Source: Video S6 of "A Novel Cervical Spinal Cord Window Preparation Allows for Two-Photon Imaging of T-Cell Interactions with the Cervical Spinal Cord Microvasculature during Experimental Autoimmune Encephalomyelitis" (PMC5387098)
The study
The authors open a surgical window over the neck part of the spinal cord (vertebrae C2 to C5) in anaesthetised, ventilated mice and use two-photon microscopy to film injected immune cells and the small blood vessels there.

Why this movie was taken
It is an example of transferred T cells at post-capillary venules of a C57BL/6 mouse with EAE, a model of multiple sclerosis, at disease onset (day 22 after immunization). Activated myelin-specific (2D2) CD4+ T cells were injected through a carotid catheter: some express GFP (green), others carry the dye CMAC (blue). Vessels are red, from an injected Alexa Fluor 594 anti-endoglin antibody that labels endothelium. Single panel, 400 × 400 µm field, 12 z-planes 4 µm apart, depth 47 to 91 µm. The printed clock runs from 0 to 19 min 40 s; the sequence was cropped at 5:40, 7:00 and 11:20 because the mouse moved. Scale bar 50 µm.

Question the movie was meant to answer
Where are the labelled T cells relative to the vessels, and how do their position, shape and movement change, if at all, over about 20 min?

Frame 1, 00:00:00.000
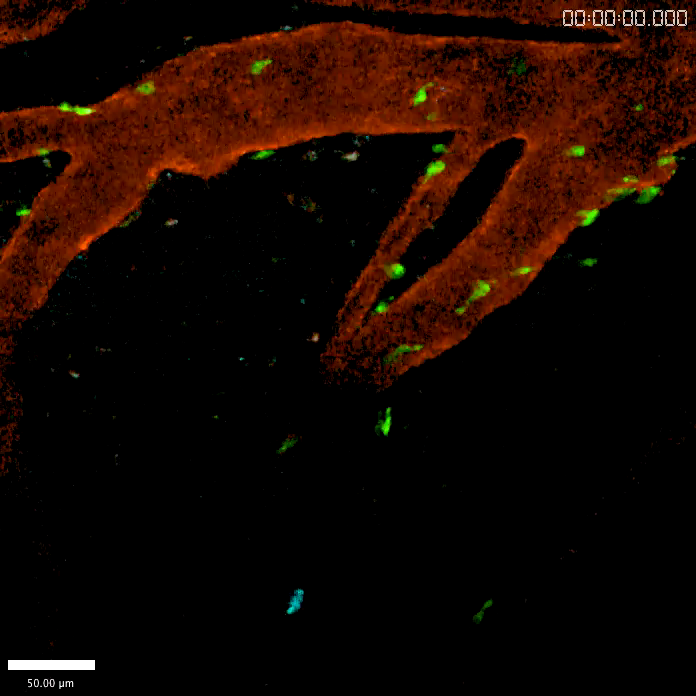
The inflamed spinal cord's post-capillary venules are where myelin-specific T cells cross from blood toward nervous tissue. Anti-endoglin outlines a venule roughly 50-60 µm wide with narrower branches joining it. A healthy venule's tight-junctioned endothelium admits few T cells. In EAE, other work shows that it raises adhesion molecules such as VCAM-1 and ICAM-1, which let activated T cells arrest through integrins, crawl, and cross into the perivascular space. There, antigen-presenting cells can re-stimulate them before they pass the glia limitans into the parenchyma. 2D2 cells recognise a MOG peptide, so they can respond to myelin antigen. The movie asks which of these steps the cells are at, and whether they move on within 20 minutes.

At disease onset, the T cells are already concentrated at the venules: most of the 20 or so GFP cells overlie the vessel or hug its margin, with a cluster along one outer wall. Some are round, while others are stretched or tailed, a shape that suggests crawling but does not prove it. A few GFP cells and the lone CMAC cell lie away from labelled vessels, so they have probably left the blood, though unlabelled capillaries could hold them. In this 44 µm-deep stack, overlap alone cannot separate luminal from perivascular cells.

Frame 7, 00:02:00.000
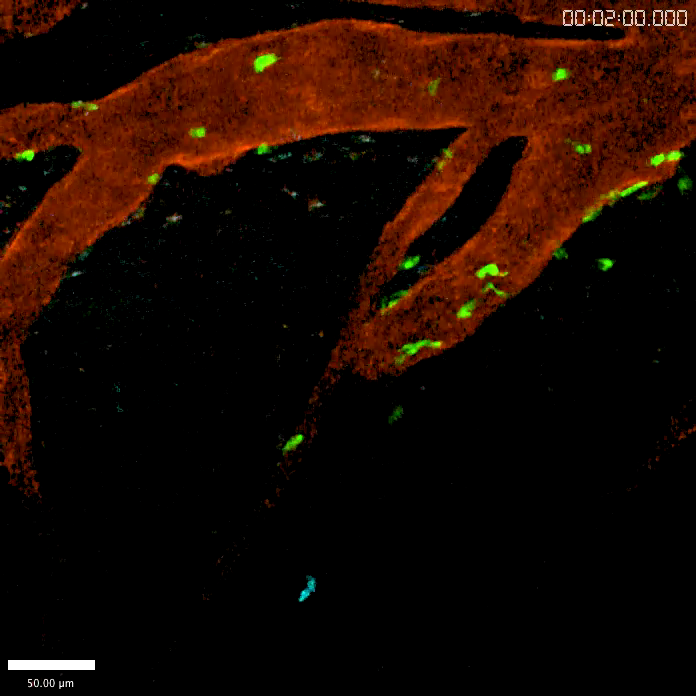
Most of the T cells are holding onto the venule wall and moving little, while a minority crawl or change place. In the main venule near the fork, one GFP cell advances steadily about 20 µm in two minutes, roughly 10 µm/min, while nearby cells barely shift. That pace suits integrin- and actin-driven crawling; free cells in venular blood would be far faster. Toward the other end of the main venule, a round GFP cell leaves its site between 1:00 and 1:20 while its neighbour stays bright, so it probably let go of the wall. A similar cell lies about 35 µm away at 2:00; it may be the same one re-attached, or a new arrival.

In the lower branch, two or three cells draw together during the first minute, then reshape and separate, which shows active motility. Farther up that branch's outer margin, a GFP spot within the wall at 0:40 straddles the endoglin edge at 1:20 and lies just outside at 2:00. It may have crossed, although a cell creeping around the outside of the vessel would look similar.

One correction: a GFP cell I considered probably outside the blood lies along a thin endoglin-positive vessel now visible, so it may be inside or beside it.

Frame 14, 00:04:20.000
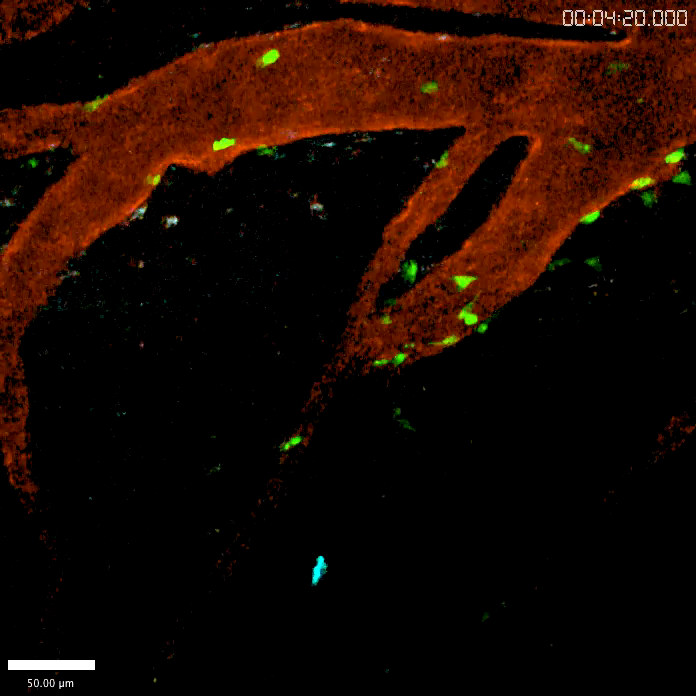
One T cell in the lower branch has probably crossed the endothelium, while most others stay anchored and a few crawl. At 2:00 its tip reaches the outer margin from within and no signal lies beyond. From 2:20 a GFP body sits just outside while a remnant stays at the edge. By 4:20 most of that signal is outside, reaching about 5 µm beyond the endoglin, and two cells remain inside where there were three. Diapedesis explains this best, although a cell sliding around the vessel's outer surface could look alike in this projection.

The crawler near the fork keeps its course, covering about 33 µm in 2 min 20 s (roughly 14 µm/min), while GFP cells beside it stay put, so it is not being carried by cord movement. A second cell in the main venule moves about 15 µm in the same general direction, lengthening as it nears the wall. Persistent travel suggests repeated making and releasing of integrin contacts, whereas anchored cells probably keep theirs. Flow direction is unknown.

The CMAC cell, far from labelled vessels, moves about 12 µm along its long axis toward the venules, probably migrating in tissue, although an unlabelled capillary remains possible.

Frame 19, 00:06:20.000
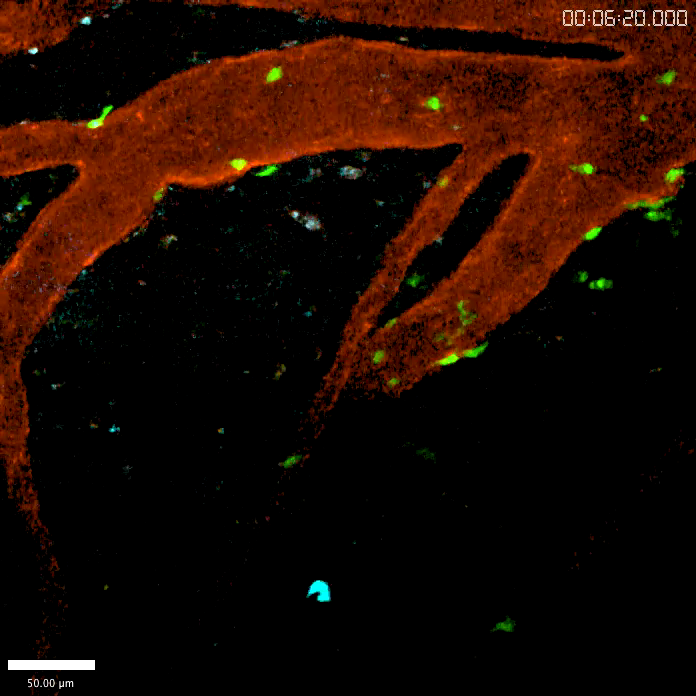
The T cell that probably left the lower branch now lies wholly outside: at 5:00 it reaches about 9 µm beyond the endoglin, and at 6:20 it lies flattened along the outer margin, so it has stayed out through a change of depth. At the other end of the main venule, where another branch joins, a GFP body on the inner margin has an outer lobe by 5:00, joined to it by a neck at the endoglin line. This may be one cell part-way through the wall or two cells touching across it.

The cord slipped about 10 µm around the cropped interval, so I judge movement against the fork. The persistent crawler advances another 28 µm, about 14 µm/min as before, which suggests sustained polarity. The second crawler follows the wall about 14 µm toward the fork by 5:20, then rounds up just inside the margin and backs about 5 µm by 6:20, near a GFP cell just outside.

Most other venular cells stay within about 5 µm of their sites. Beyond the outer wall, one cell moves about 14 µm to join another, and a distant GFP cell shifts about 12 µm, probably migrating outside the blood. The CMAC cell has paused, bending into a hook, probably as it reorients.

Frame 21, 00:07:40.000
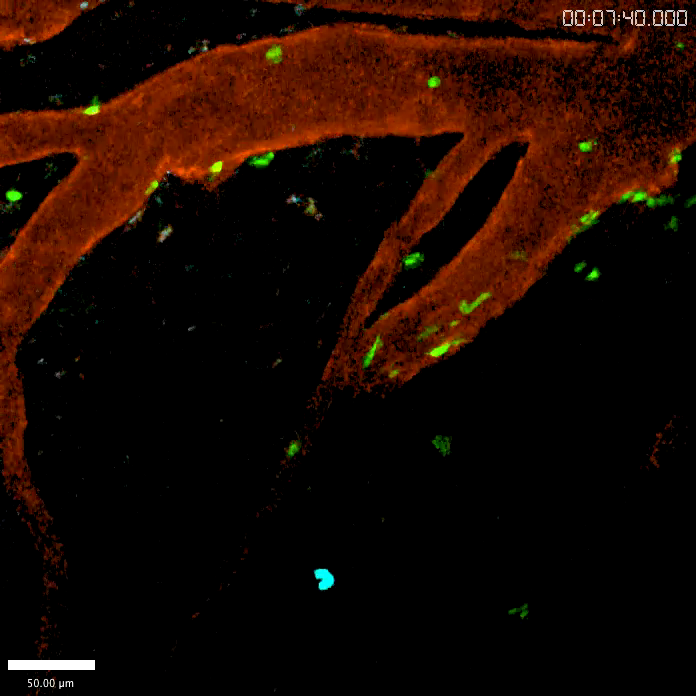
The T cell that seemed to be arresting has turned back. Corrected for the cord's roughly 6 µm slip, this second crawler retraces about 14 µm along the inside margin in 80 s (about 10 µm/min), now away from the fork, leaving behind the GFP cell just outside the wall, which holds its place. Its crawling is therefore reversible rather than a drift in one direction, probably because integrin contacts can form and release at either end of the cell. The persistent crawler is probably the GFP cell now dim near the far end of the wide venule, about 16 µm farther on (12 µm/min), although the gap at 7:00 makes its identity uncertain.

At the other end of the main venule, the two-lobed GFP body still spans the endoglin line, its outer lobe short and faint.

In the lower branch, several GFP cells lengthen to about 20 µm roughly along the vessel's axis without travelling far. They are probably polarising, though changed depth or motion could contribute. The CMAC cell stays put while its hook turns, whereas two distant GFP cells each shift about 11 µm, perhaps in tissue.

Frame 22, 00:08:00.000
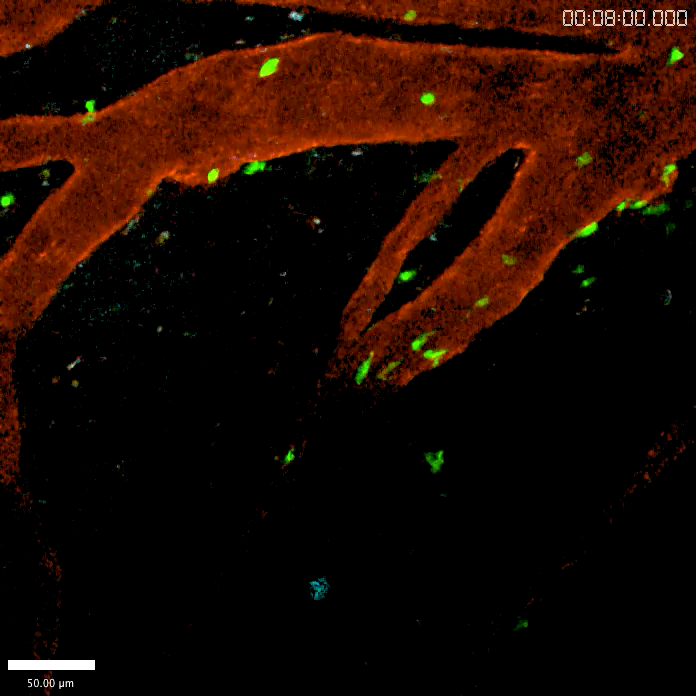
Over these 20 seconds the T cells hold their places. Cells inside, beside and far from the venule all shift by a similar amount in nearly the same direction, as does the vessel fork, so most of the displacement is the cord slipping rather than crawling. The second crawler keeps almost the same distance from the GFP cell just outside the wall, so no further travel can be resolved.

In the lower branch, one stretched cell now appears compact while its neighbours stay elongated or look forked. T cells can retract a protrusion this quickly, but the focal depth also changed, so the polarisation I suggested remains uncertain. The same depth change probably explains the CMAC cell's dimming and the brightening of a GFP cell in the wide part of the venule; neither shows death or arrival. The two-lobed GFP body at the main venule's other end still meets at the endoglin line. Its outer lobe is brighter and its inner one dimmer, which a depth change alone could produce.

One correction: a distant GFP cell I placed provisionally in tissue lies near a faint endoglin-positive vessel now visible, so it may be inside or beside it.

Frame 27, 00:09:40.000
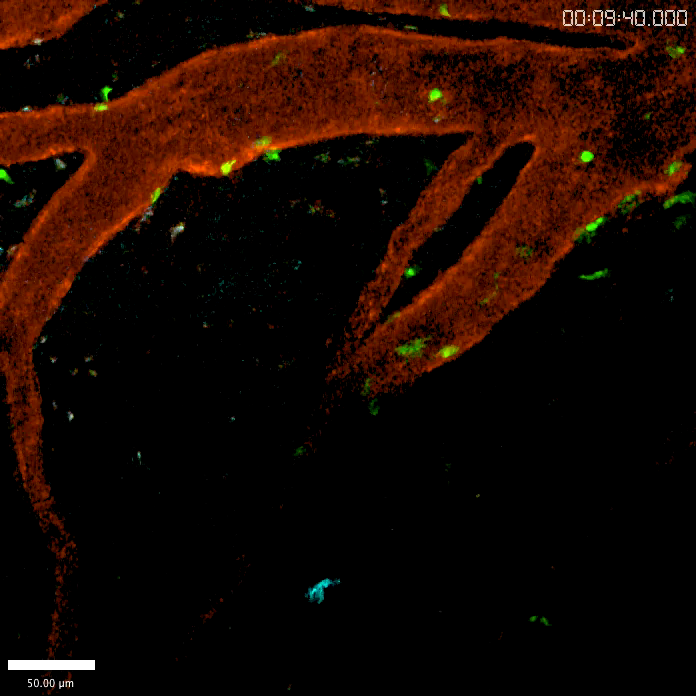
Arrest still dominates at the venule wall. The cord slips about 8 µm, mostly in the last 20 seconds, yet most GFP cells keep their places relative to the fork. The second crawler stays within a few micrometres of its former distance from the cell outside the wall, so its pause has lasted about two minutes, and adhesion alone does not commit it to crossing. From 8:40 another GFP cell shows just inside the wall, opposite that outer cell, and by 9:20 the two touch at the endoglin line; it could have crawled there or come into focus. The two-lobed body at the venule's other end still spans the wall, its lobes joined by a thin neck.

At the distal end of the lower branch, a stretched GFP cell moves about 10 µm along the branch axis past the last clearly labelled endothelium before dimming. It may be following a deeper part of the vessel or its perivascular space, or leaving it.

Farther out, a lobed GFP cell becomes rod-like, consistent with polarising, then fades as the cord slips, so its loss is not evidence of departure. The CMAC cell extends a side process and drifts about 8 µm back away from the venules, slower than before, probably probing as it turns.

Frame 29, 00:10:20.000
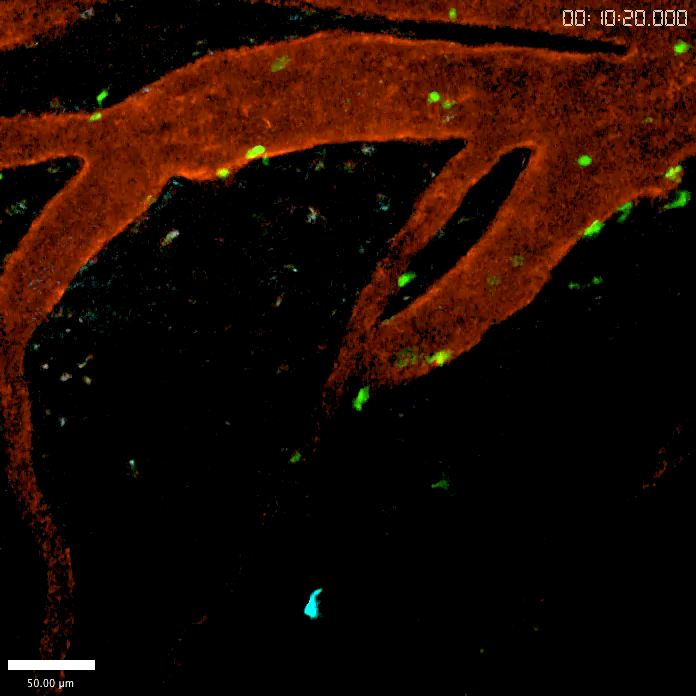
The CMAC-labelled T cell is migrating again. It draws in its side process and becomes a compact teardrop, yet relative to the fork it moves about 6 µm in 40 s (9 µm/min), directed away from the venules. Dropping one protrusion while its body advances suggests that it has settled on a new front.

Adhesion still holds most T cells at the venule. The cord slips about 4 µm; measured against the fork, the second crawler and most wall-associated cells stay within a few micrometres of their sites. GFP cells in the neighbouring upper vessel and in the wide venule's far end each shift about 7 µm, consistent with slow crawling.

Opposite each other across the venule wall, the inner GFP cell brightens while the outer one shrinks and dims. Focal depth changed too, so this does not show passage inward, nor does it exclude it.

At the lower branch's distal end, the stretched cell that had dimmed is bright and compact again, a few micrometres farther out and beyond the last labelled endoglin, so its outward travel was real and the dimming focal. It now lies about 15 µm from the nearest thin vessel, which suggests exit, though a deeper unlabelled segment remains possible.

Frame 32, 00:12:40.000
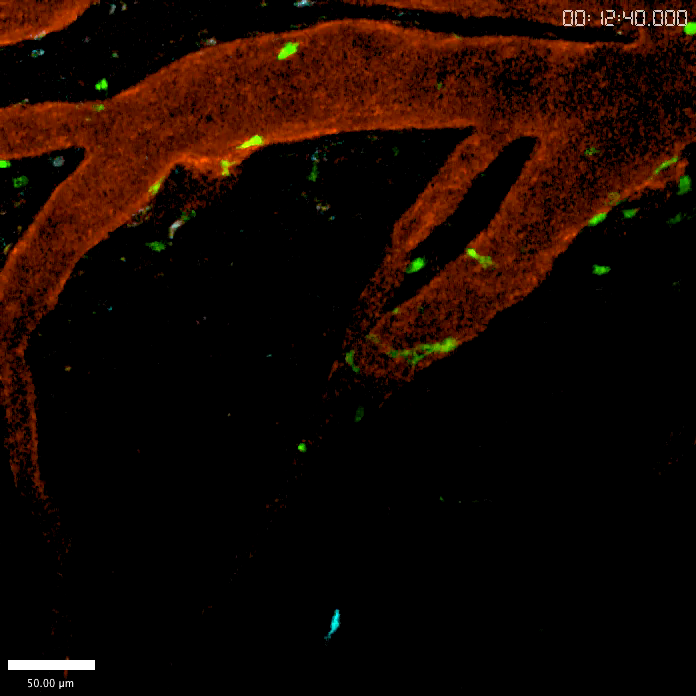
The CMAC-labelled T cell keeps migrating away from the venules. Corrected for the cord's 6-7 µm slip, it travels about 19 µm (8 µm/min), stretching into a narrow, tailed form. GFP cells nearer the venule follow the slip, so tissue motion does not explain this. Its sequence of hook, side process, compaction and travel suggests a pause to reorient rather than lasting arrest.

At the venule, adhesion still dominates. Most cells along the main venule's margins stay within about 5 µm of their sites, including the second crawler, now still for five minutes. The GFP cell that lay just outside the wall opposite the inner one is no longer visible, while the inner one remains. In the lower branch, one GFP cell shifts about 10 µm and stretches to 18 µm, its leading end reaching the inner margin; it is probably crawling, and crossing is not shown. Near the branch's distal end, two GFP cells now form a continuous strand, either from stretching or from overlap. Beyond the outer wall, a drawn-out cell becomes compact, probably retracting its processes.

Focal depth changed again, so GFP cells newly visible outside the venule are not evidence of exit.

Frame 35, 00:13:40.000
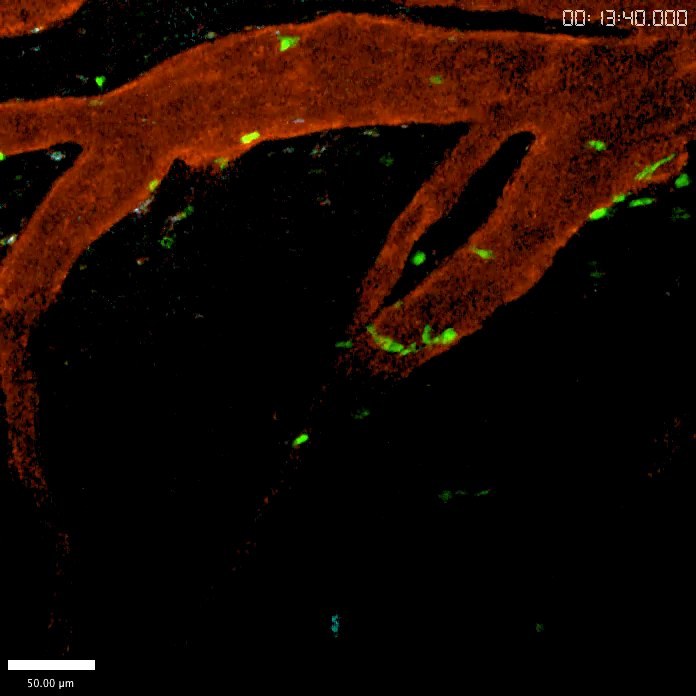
Adhesion still holds most T cells at the venule, but cells along its outer wall show renewed motility. After correcting for the cord's 3 µm slip, one GFP cell just outside the wall moves steadily about 8-10 µm in a minute and lengthens along it, while its brightest neighbour stays put. It is probably crawling over the perivascular surface of the vessel. Just inside the margin, another GFP signal lengthens to about 25 µm, either one polarising cell or two overlapping ones.

The continuous strand in the lower branch now resolves into separate curved and compact bodies, so overlap of neighbouring cells explains it better than one stretched cell. The cell whose tip reached the inner margin there dims and reappears in almost the same place, so it has not visibly crossed.

The CMAC cell moves only about 5 µm and looks compact and dim. Its migration may have paused again, but it is also leaving focus, which limits both readings. The faint GFP strand newly visible in the distance probably reflects the same change in depth.

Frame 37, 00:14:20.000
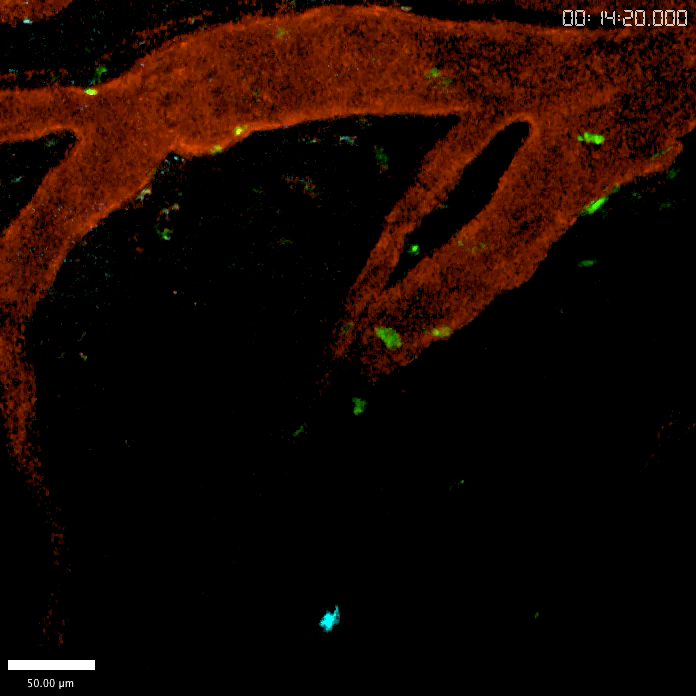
Adhesion still holds the T cells I can follow at the venule. The cord slips about 7 µm, and GFP cells along the main venule's inner margin, in its wide end and between the two branches stay within about 4 µm of their places relative to the fork. On the outer wall, the brightest cell keeps its site but now lies as a narrow body along the vessel, perhaps polarising without advancing. The neighbour that was crawling there has faded, so its path cannot be continued.

In the lower branch, the long curved GFP signal is replaced by one compact body at the same site. Protrusions may have been withdrawn, but many cells dim while others brighten, so focal depth has changed and this is not evidence of retraction, departure or crossing.

The CMAC cell is bright again, showing that its dimness was focal. It moves only about 4 µm relative to the fork and has a short process, which supports a renewed pause, probably with local probing.

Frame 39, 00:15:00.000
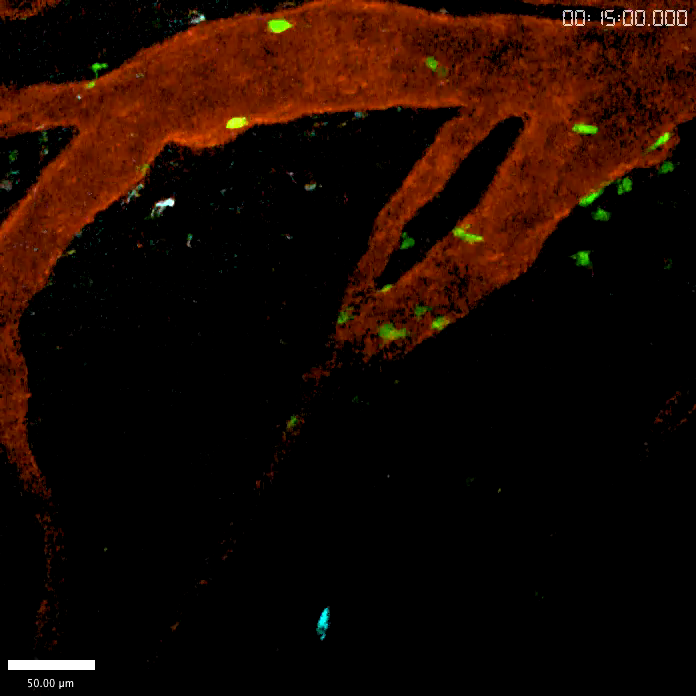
The T cells remain attached or clustered at the venule, and this interval argues against departure from the outer wall. After correcting for the cord's roughly 5 µm slip, GFP cells along the main venule's inner margin, in its wide end and between the two branches stay within about 3 µm of their sites. Several outer-wall cells brighten at or near places where faint signal was already present, along with the endothelium, so focal depth explains this better than fresh arrival or crossing. The crawler lost earlier may be among them, but its identity cannot be recovered.

In the lower branch, a faint GFP signal is now a bright, forked body about 17 µm long, perhaps a polarised cell or two overlapping ones.

The CMAC cell narrows to about 18 µm and shifts about 6 µm relative to the fork, perhaps restarting migration.

The thin endoglin-positive vessel beyond the lower branch shows clearly again, with its GFP cell at the site it has held since early on. The cell that moved out past the branch's end is a different one, now faint and about 25 µm to one side of that vessel, so the vessel does not account for its position.

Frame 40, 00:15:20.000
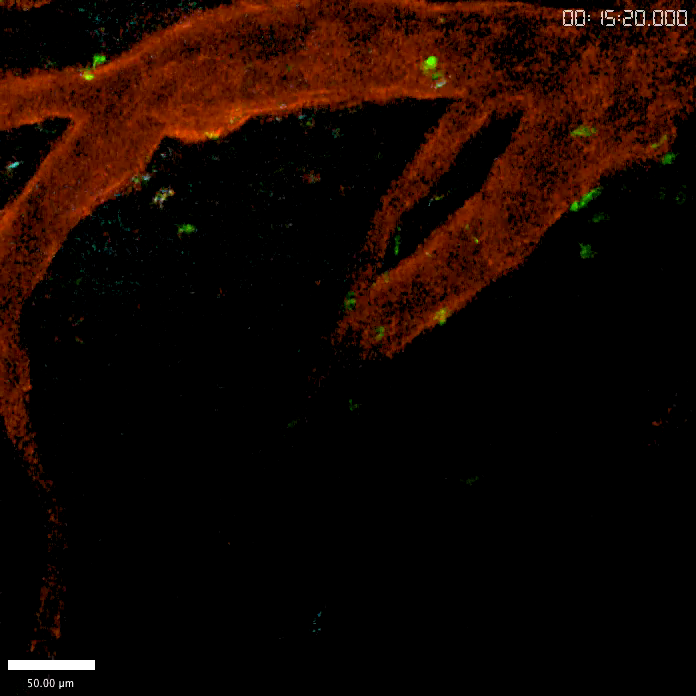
The T cells show no resolvable change in behaviour over these 20 seconds; what changed is the depth of cord being sampled. The cord slips about 6 µm, and GFP cells in the wide venule and at its inner margin, the forked body in the lower branch and the distant CMAC cell all fade together. The endoglin signal of the lower branches and the thin vessel beyond them weakens too. Cells in blood, at the wall and in tissue would not detach or die in step, so this is not mass release or death.

Cells still in view remain near their sites, including the pair beside the upper vessel and the cell at the lower branch's outer margin, so adhesion probably persists. The brightest outer-wall cell still lies along the vessel, slightly longer than before. GFP cells brightening away from the venule already had faint signal there, so they are not newly emigrated. The remnant of the CMAC cell largely follows the slip, leaving its possible restart unconfirmed.

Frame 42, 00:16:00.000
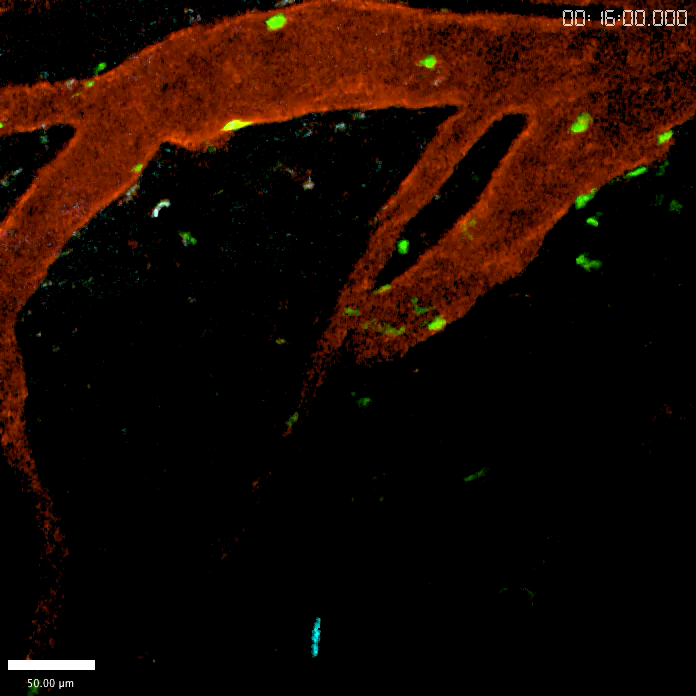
The T cells that faded together reappear together, close to their former sites, confirming that they were still attached or lodged there rather than released. Endoglin in the lower branches and the thin vessel beyond them recovers too, and a GFP cell again lies on that vessel, supporting its vessel association. The cord slips about 4 µm. The pair beside the upper vessel and the cell at the lower branch's outer margin simply follow it. In the wide venule, a long-anchored GFP cell is back within about 4 µm of where it was at 15:00, so its apparent shift in between was tissue distortion rather than crawling.

The CMAC cell is now a straight rod about 23 µm long. Relative to the fork it has advanced about 9 µm since its last clear view at 15:00 (about 9 µm/min), in its earlier direction, so it is polarised and migrating.

Between the branches and on the outer wall, stretched cells look compact, perhaps by retraction. The bright GFP cell at the main venule's upper margin is not new: it has been in this part of the vessel since the start, creeping about 15 µm toward that margin over 16 minutes, so slow crawling accounts for it without arrival from blood.

